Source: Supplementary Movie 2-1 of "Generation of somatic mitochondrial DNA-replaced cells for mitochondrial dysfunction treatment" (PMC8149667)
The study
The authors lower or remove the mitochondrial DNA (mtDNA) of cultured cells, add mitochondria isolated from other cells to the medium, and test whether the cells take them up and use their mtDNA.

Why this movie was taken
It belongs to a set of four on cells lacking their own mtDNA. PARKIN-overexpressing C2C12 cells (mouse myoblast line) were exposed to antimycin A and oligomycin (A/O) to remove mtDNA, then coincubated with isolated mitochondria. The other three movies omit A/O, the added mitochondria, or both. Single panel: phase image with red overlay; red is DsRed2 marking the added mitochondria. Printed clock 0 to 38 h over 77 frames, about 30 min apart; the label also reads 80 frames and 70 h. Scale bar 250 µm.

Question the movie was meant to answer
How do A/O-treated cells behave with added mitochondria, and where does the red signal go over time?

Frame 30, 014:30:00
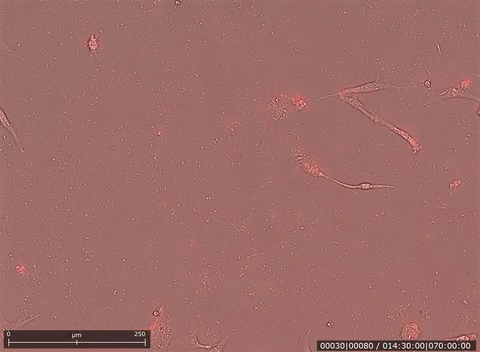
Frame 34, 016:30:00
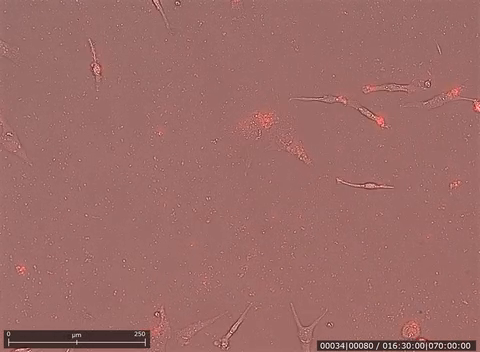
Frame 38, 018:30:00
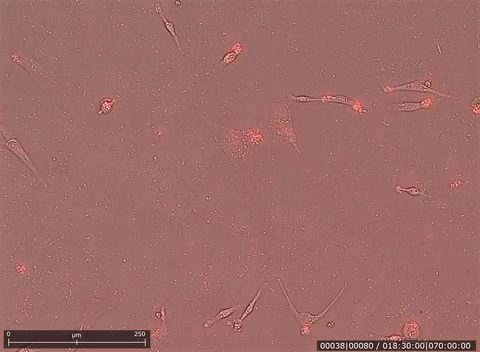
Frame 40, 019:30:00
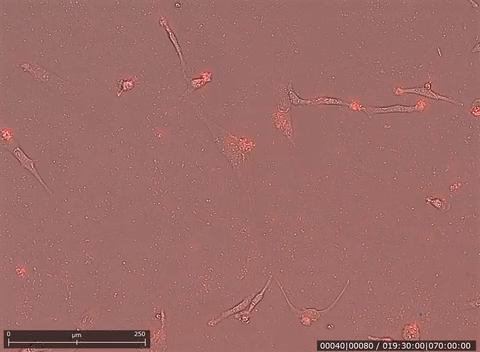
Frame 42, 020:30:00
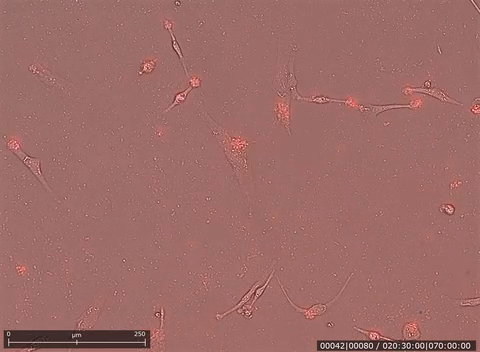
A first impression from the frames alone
Scattered donor puncta gather into a rear patch as a flat cell polarizes, like capping. While the two cells are flat and widely spread (about 11:30-18:30), DsRed2 is scattered as fine puncta over the body. When one of them narrows and spreads a thin front (about 19:30-26:30), its signal becomes a dense rear patch that travels with it. The notes mostly treat rear clumps as large settled aggregates that were picked up whole, and fine puncta as a separate, probably internal pool. This sequence suggests the two can interconvert with cell shape. In other cells, cross-linked surface cargo is swept rearward by actin flow and caps at the rear; internal vesicles gathering behind the nucleus would look similar. If it is capping, 'dispersed puncta' is weaker evidence of uptake than assumed. Simple compaction of a narrowing cell is the main alternative.

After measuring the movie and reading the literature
Red grains gather behind nucleus as cell turns
In one crawling cell, spread grains of added mitochondria became a tight patch behind the nucleus while the patch's centre kept about the same distance from the cell's back end, so a sweep to the rear is not needed to explain it, although half-hourly images cannot rule one out.

The tests that would decide the mechanism cannot be run on this file: single-grain tracks at 1-2 min, a membrane marker, surface quenching or stripping, and a block of actin flow. What follows rests on one cell with hand-marked tips.

A lasting change from scattered red grains to a rear patch is seen in 1 of 2 flat cells. It is not the cell that enters from the top: that cell (A) goes left and down. The patch beside the chain belongs to cell B, which peels off the middle spindle and turns upward. B already had a rear patch at 13:30-15:00, so its scattered stage is a transient.

In B, red ahead of the nucleus falls from 0.21-0.27 at frames 35-36 to 0.00 at frame 40 (0.00-0.15 with shifted marks and thresholds), and effective area falls, unevenly, from 381-593 px at 34-39 to 257-293 px at 50-54. The centre of the red stays 24-31 px from the rear tip through frames 36-47 while the nucleus draws away from 37 to 55 px. A thin front extends and the body narrows. At frame 48 the tail retracts and the red nears the tip. Shape change can account for most of this, so rearward transport is not required.

Three measurements go against that reading. The spread of the red along the axis also falls, 13.9 to 7.7 px between frames 36 and 40; the front-most red is nearly still in the lab while the cell advances; and total red is unsteady, 5.6k to 11.0k over frames 37-41 before returning to 6.5-7.7k. Flow, or red from cell A in contact at 34-38, could produce them. I put shape change at about 55% and capping at about 20%.

In cell A, the dense patch stays behind as the body leaves, and a tail fragment stays on the substrate to frame 77, while fine grains remain with the body through frames 47-59. In this 1 cell, fine grains did not cap. A's total red rises about sixfold over 23-34. Shedding does not prove the dense material was outside, since a torn tail can hold internal cargo.

Other movies could not test the event (0 of 4 measured). The source paper, including Fig. 4i and the movie legends, reports surface aggregates in other cells and no engulfment in rho0 cells, with no rear patch in the passages read. The nearest opened paper, PMC4190914, reports attachment, engulfment and perinuclear gathering; the link to a turn, in one cell, is what is left. Uptake state and cause are untested.

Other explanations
1. Surface capping by actin flow. For: front emptied of red at 36-40, axial spread 13.9 to 7.7 px, front red nearly still in the lab; tufts at the back ends of several cells (not counted); A leaves dense red behind. Against: no trend of the centroid toward the rear tip; A's body puncta did not cap over frames 47-59, 1 of 1 cell. About 20%. 
2. Internal vesicles held behind the nucleus. For: perinuclear accumulation in PMC4190914. Against: red-to-nucleus distance grows from about 9-10 to 32 px while distance to the rear tip stays level. About 15%. 
3. Red gained from cell A or picked up. For: contact at 34-38 and red doubling 5.6k to 11.0k over 37-41. Against: back to 6.5-7.7k at 50-54; no clump seen joining. About 10% as main cause in B; a likely contributor in A, whose red rises about sixfold. 
4. Compression or display artefact: distorts areas and totals, but the patch is seen in phase texture and colour.

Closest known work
Nearest opened: PMC4190914 (passages): isolated DsRed2 mitochondria attach to the surface, are engulfed in 1-2 h and gather near the nucleus, 5 min frames. Same: scattered donor red becomes gathered. Left as new: one cell in which gathering goes with a turn and lies behind the nucleus. 
PMC8149667 (source, passages): surface aggregates on other cells; no cell-level redistribution. 
PMC4868981 (opened, passages): engulfment by cell extensions; no rear gathering in passages read. 
PMC12849310 (opened, passages): detached Dictyostelium has retrograde actomyosin flow but attached particles do not move; different cells. 
PMC5299216 (abstract only): beads on 3T3 lamellipodia move rearward with actin. 
PMC7463699 (abstract only): nucleus and mass at the rear in polarising fibroblasts.

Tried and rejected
Identity as written: the cell from the top is not the one beside the chain. Capping as a shift of the red centroid to the rear tip: not found at 36-47, though the axial spread shrank, so capping is not excluded. A first deposit box was misplaced and replaced. Thresholded red of the clump at (245,146) fades to 0 by frame 63 though the clump is visible in phase at 61, so it is not used as evidence. Puncta tracking not attempted (blocky colour, 30 min frames). Searches found no report of rear gathering of donor mitochondria; titles and abstracts only.

